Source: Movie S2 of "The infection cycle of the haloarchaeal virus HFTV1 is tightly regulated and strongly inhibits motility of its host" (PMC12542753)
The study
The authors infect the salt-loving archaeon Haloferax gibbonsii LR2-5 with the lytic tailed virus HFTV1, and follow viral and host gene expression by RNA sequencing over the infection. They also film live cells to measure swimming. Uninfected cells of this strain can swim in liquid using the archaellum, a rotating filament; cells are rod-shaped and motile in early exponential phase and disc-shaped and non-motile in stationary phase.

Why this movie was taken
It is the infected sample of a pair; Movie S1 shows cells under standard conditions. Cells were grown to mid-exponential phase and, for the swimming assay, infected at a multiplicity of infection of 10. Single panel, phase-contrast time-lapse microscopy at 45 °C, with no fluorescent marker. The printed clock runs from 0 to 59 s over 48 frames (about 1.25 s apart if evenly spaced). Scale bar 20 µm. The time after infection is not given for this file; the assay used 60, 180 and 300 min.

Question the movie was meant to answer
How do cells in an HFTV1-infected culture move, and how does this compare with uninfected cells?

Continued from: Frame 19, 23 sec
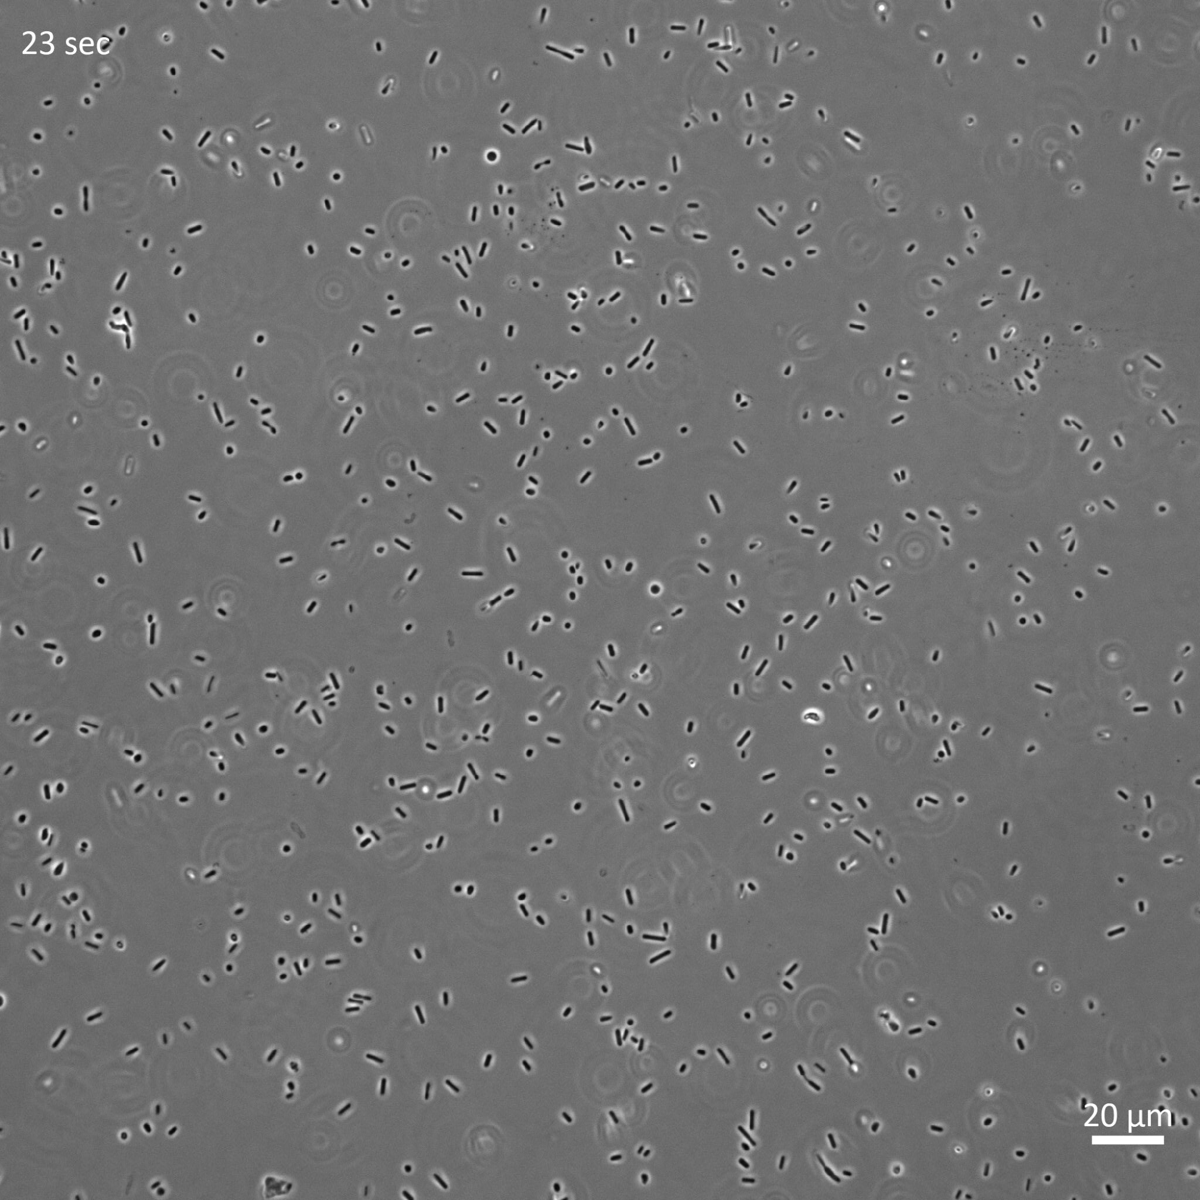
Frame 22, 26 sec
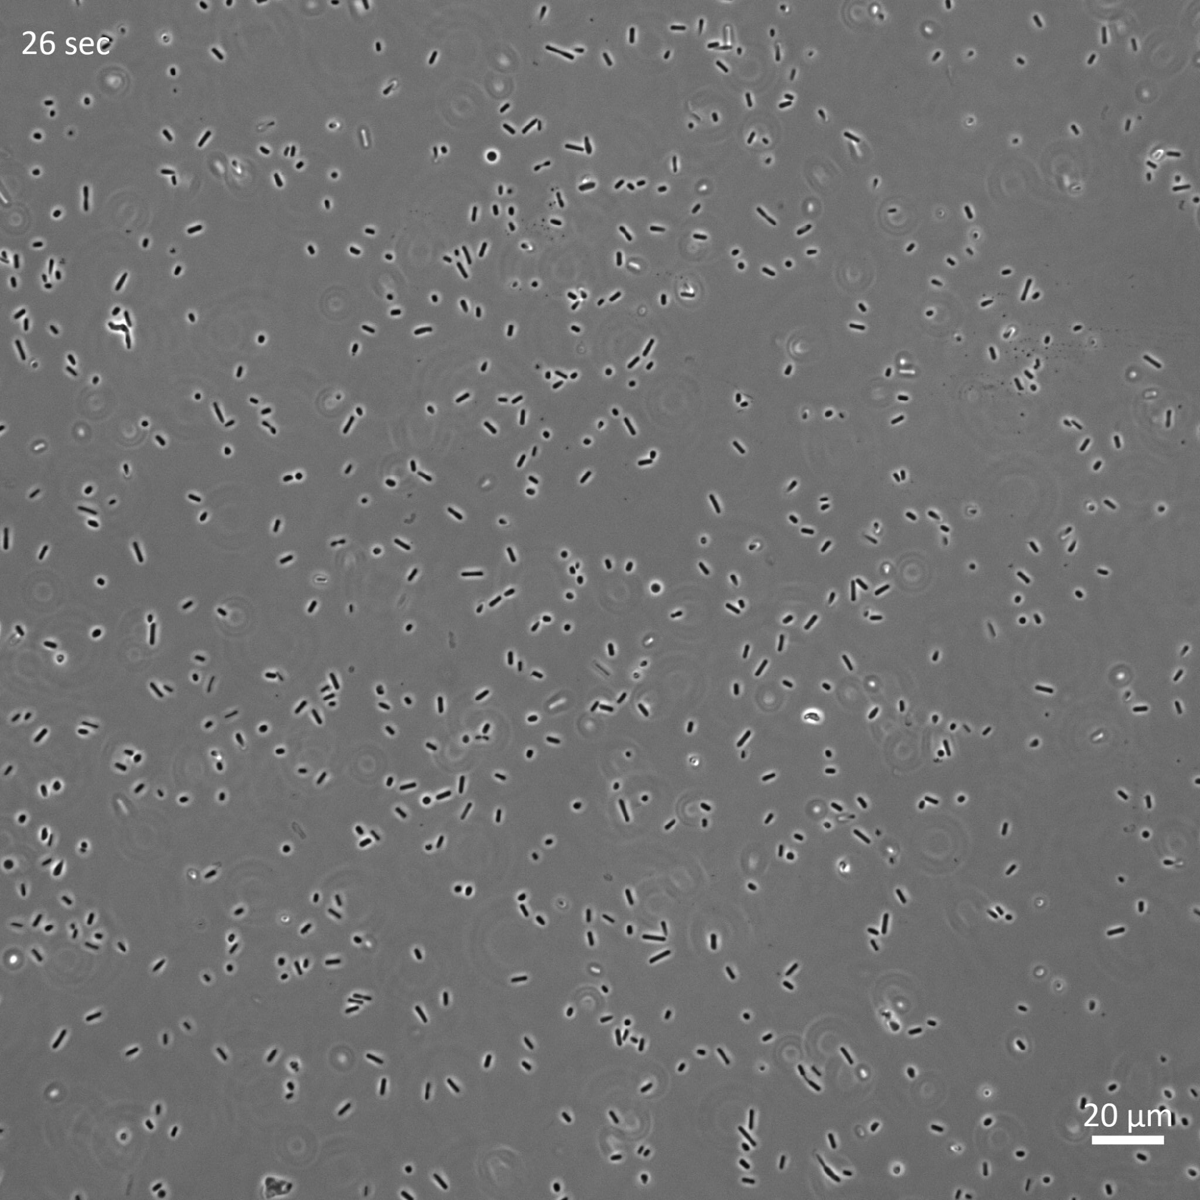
Active swimming continues in at least two cells. The round, phase-dark swimmer moves off from beside the attached cluster near the left edge and travels left and up the field, against the general drift. It covers about 20 µm in nearly 4 s (roughly 5–6 µm/s), with steps lengthening from about 5 to 8 µm. Its size and outline identify it frame by frame as the cell that had slowed at this cluster, so it has changed heading after a near-stop; *Haloferax* are known to reorient, perhaps by switching archaellar rotation, although bumping into neighbours could also turn it. Meanwhile, in the left-central clusters of the upper field, a compact cell swings left, down, right and up again at about 7–8 µm/s, an anticlockwise loop that flow could not produce.

Other suspended cells seem to be arriving at the surface. Near the centre-left rods, a bright defocused cell shifts about 3 µm, turns phase-dark and then holds still; another comes into focus farther left. Sinking or weak swimming could bring them down, but brief pauses cannot prove pilus-mediated adhesion.

Most attached cells remain in place, with no clear lysis.

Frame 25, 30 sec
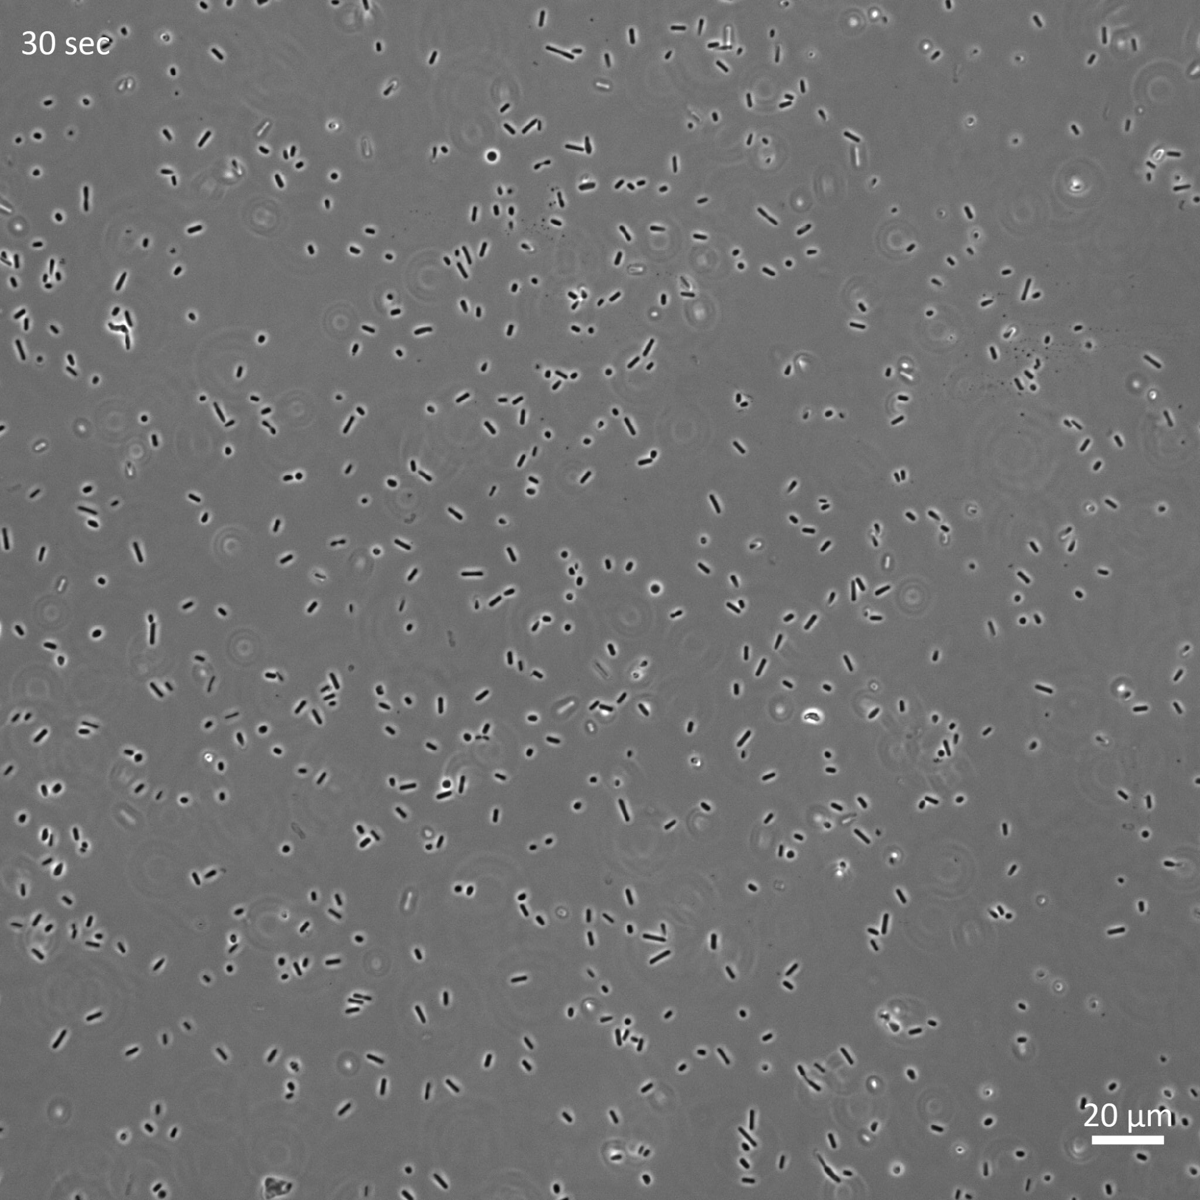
Rod-shaped cells are clearly among the swimmers. In the lower-left part of the culture, a dark rod that had swum in over the previous seconds and slowed beside an attached chain now accelerates nearly straight down and left. It covers about 30 µm in almost 4 s (7–8 µm/s), in even steps of roughly 10 µm. Drift could add to the downward part, but not the leftward 16 µm. In the upper field a pale rod crosses to the right at about 7–8 µm/s. Both point roughly along their paths, as expected if archaella push from a pole, where other *Haloferax* carry them (PMC6509185). The first rod pales as it goes, probably by leaving focus. Its slowing near the chain may have been a pause or a brush with the surface; it was not held there.

The round swimmer last seen near the left edge is gone by the next frame, so it has left the field or the focal plane.

Near the lower-left rods, a bright spot beside an attached rod becomes a short dark rod in place. That cell was probably standing on one pole and tipped flat, suggesting polar attachment can precede lying flat.

Most cells stay attached, and I see no clear lysis.

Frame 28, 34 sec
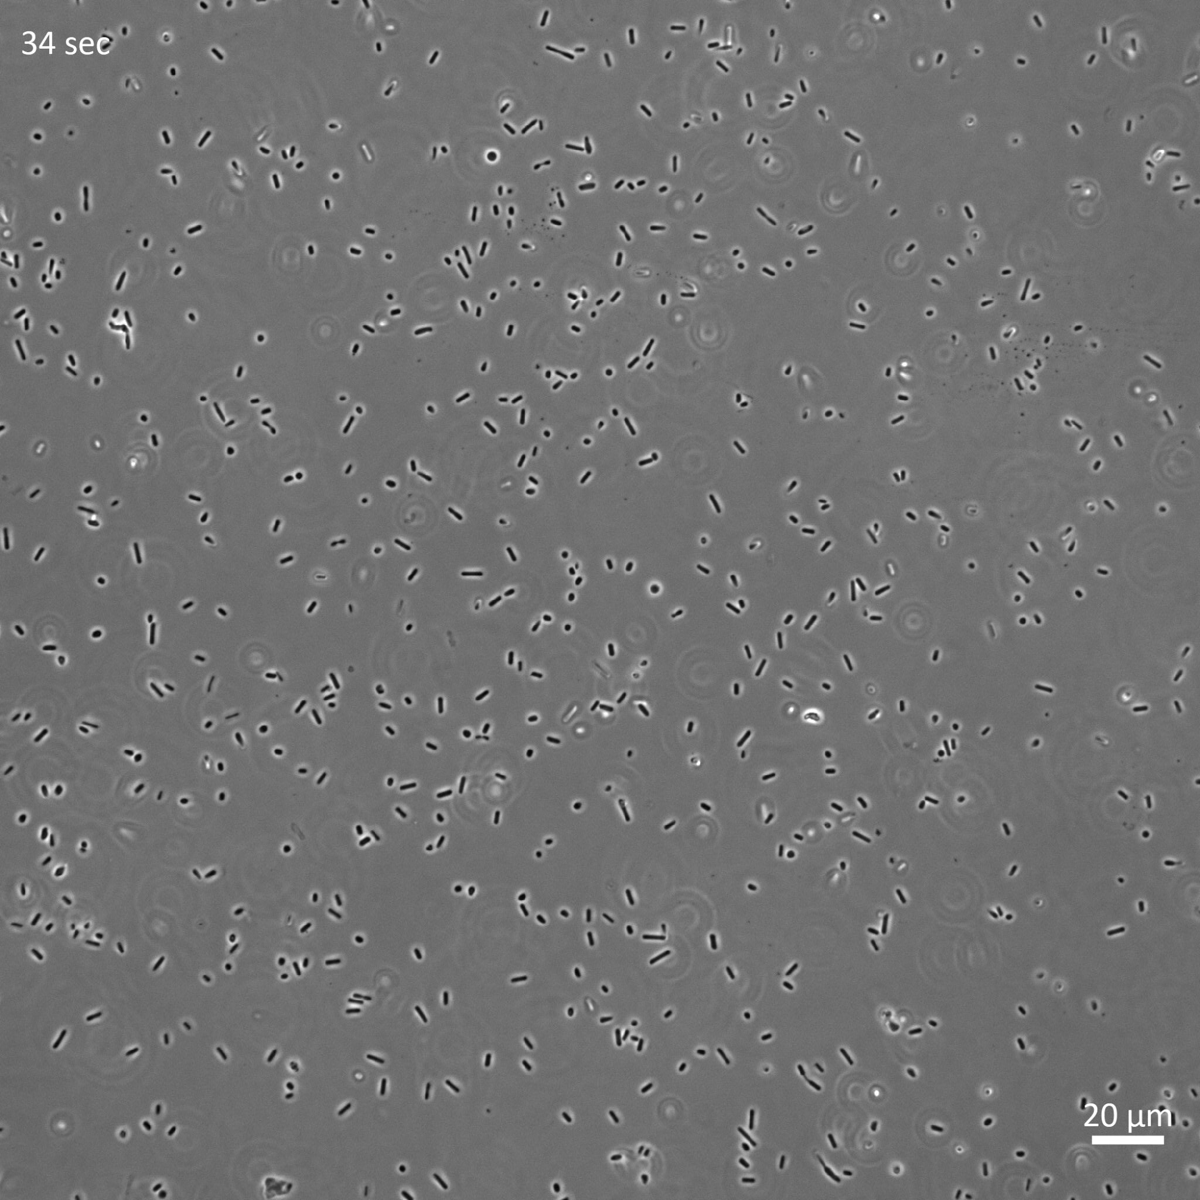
A rod near the left edge now swims up the field against the drift, so archaellar thrust still outpaces flow in some cells of this culture. It starts pale, darkens as it enters focus, and heads up and right with its long axis roughly along its path. It covers about 20 µm in 4 s (5 µm/s), with steps rising from about 5 to 8 µm, and ends as a bright spot over an attached pair. Nearby ringed cells drift only 4–5 µm downward. In the upper field the compact looping cell, or one like it, swings anticlockwise through nearly 40 µm of path at about 10 µm/s, close enough to the surface to stay in focus.

A round, phase-dark cell beside attached rods in the lower-left part of the culture shifts about 13 µm to the right, turning bright and then ringed as it leaves the surface. It is the cell that had come down there a few seconds earlier and held within a couple of micrometres for about 5 s, so its surface contact was brief. Its crosswise path suggests swimming, though faster flow away from the surface could contribute.

Conversely, a ringed cell becomes a dark rod while shifting 6 µm leftward, so exchange with the surface probably runs both ways. Most cells remain attached, without clear lysis.

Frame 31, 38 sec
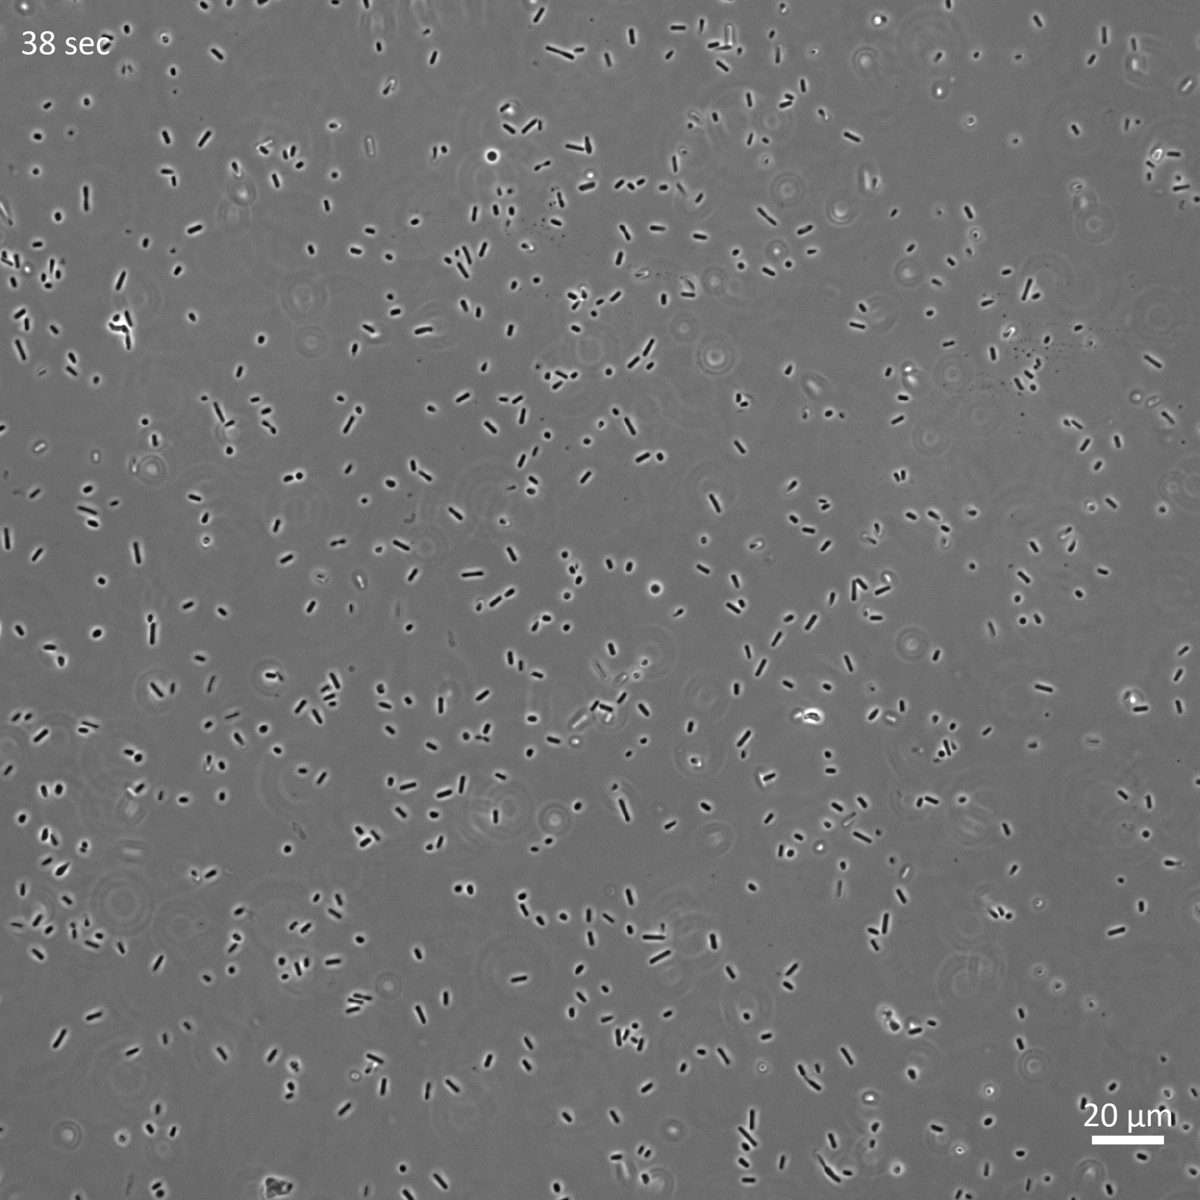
Swimming persists in the suspended fraction: the cell that left the attached rods in the lower-left part of the culture probably keeps going. Now strongly ringed, it moves right and slightly down in even steps of roughly 6 µm, covering about 18 µm (near 4.5 µm/s). Continuing this track supports archaellar thrust, but some deep, defocused cells drift 10–12 µm mainly downward, so flow may carry part of it.

A second suspended cell emerges from a cluster near the left edge and moves right and up, partly against the drift, by about 14 µm. Its rings widen, so it is probably moving away from the surface.

Surface contact also changes without travel. A pale cell darkens beside an attached rod, probably settling, while a short dark rod becomes a bright-centred ring in place, perhaps tilting upright on one pole. That would mean flattening on the surface is reversible.

Most cells remain attached, without clear lysis.

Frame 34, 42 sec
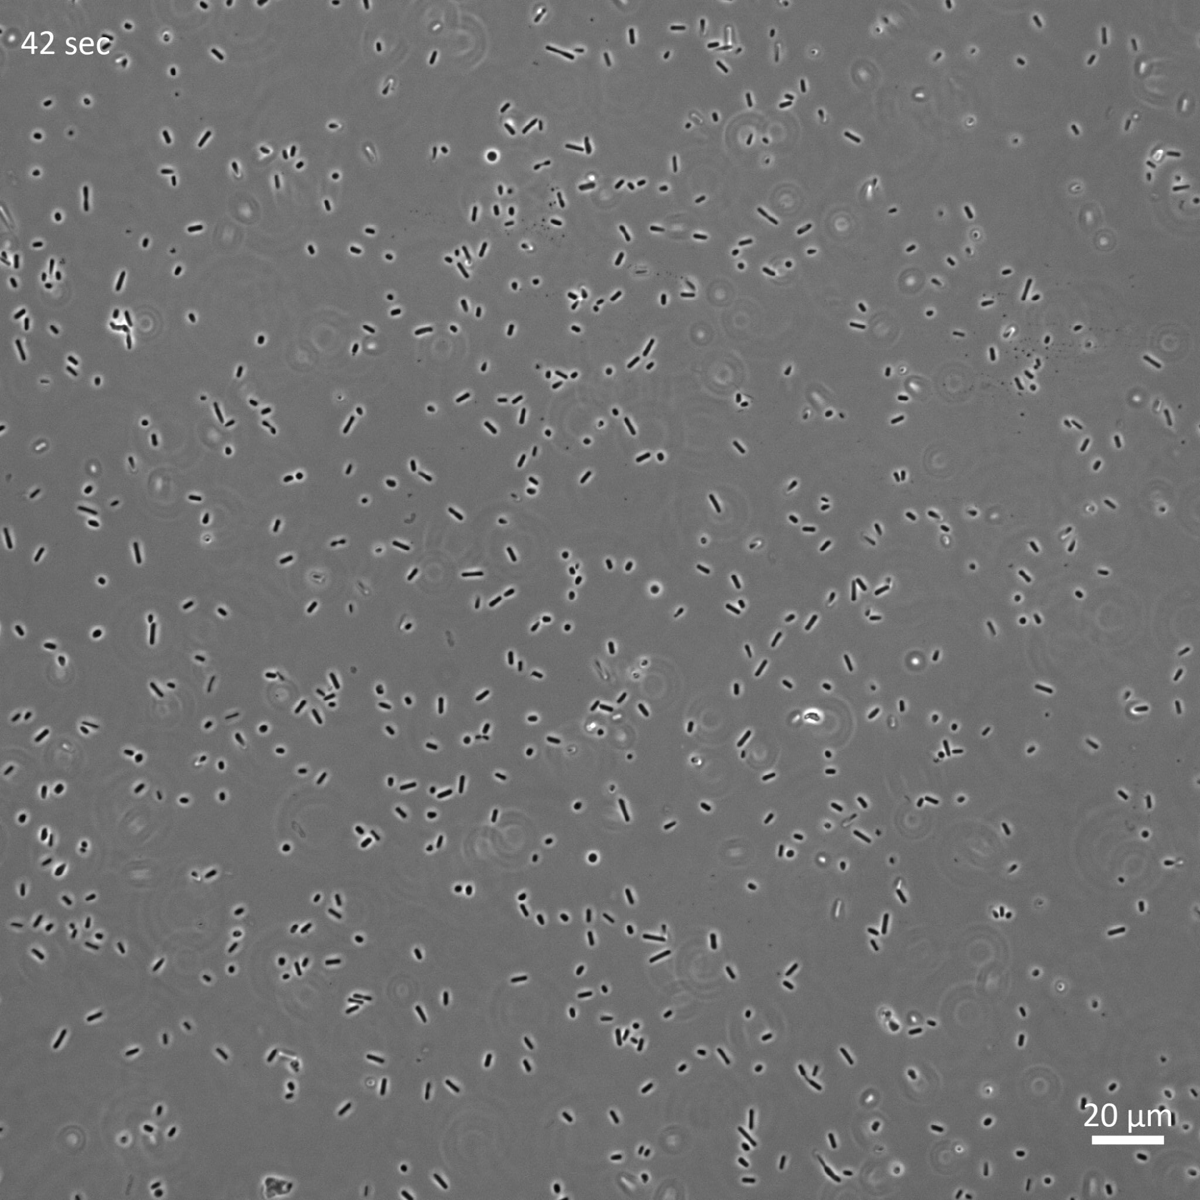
A suspended cell returns to the surface under its own power, and another climbs against the flow. Below the central clusters, the ringed cell that had been moving right keeps going right and down by about 15 µm in nearly 4 s (roughly 4 µm/s), brightens to a point, then turns compact and phase-dark as it comes into focus. Another suspended cell farther right drifts only about 5 µm, almost straight down. Drift may therefore supply part of the downward motion, but it does not easily explain the 10 µm rightward, so archaellar thrust probably contributes.

Farther right, a bright cell passes over an attached rod and shifts about 7 µm up the field, against the drift, its rings widening as it leaves focus. It had been climbing steadily for over ten seconds at about 2 µm/s, so it is a slow swimmer passing the rod, not a cell letting go of it.

Beside a central cluster, a pale rod foreshortens to a bright spot while shifting about 4 µm. It has been drifting slowly and changing orientation throughout, so it is probably suspended and tumbling, not pivoting on an attached pole. Most cells stay attached, without clear lysis.

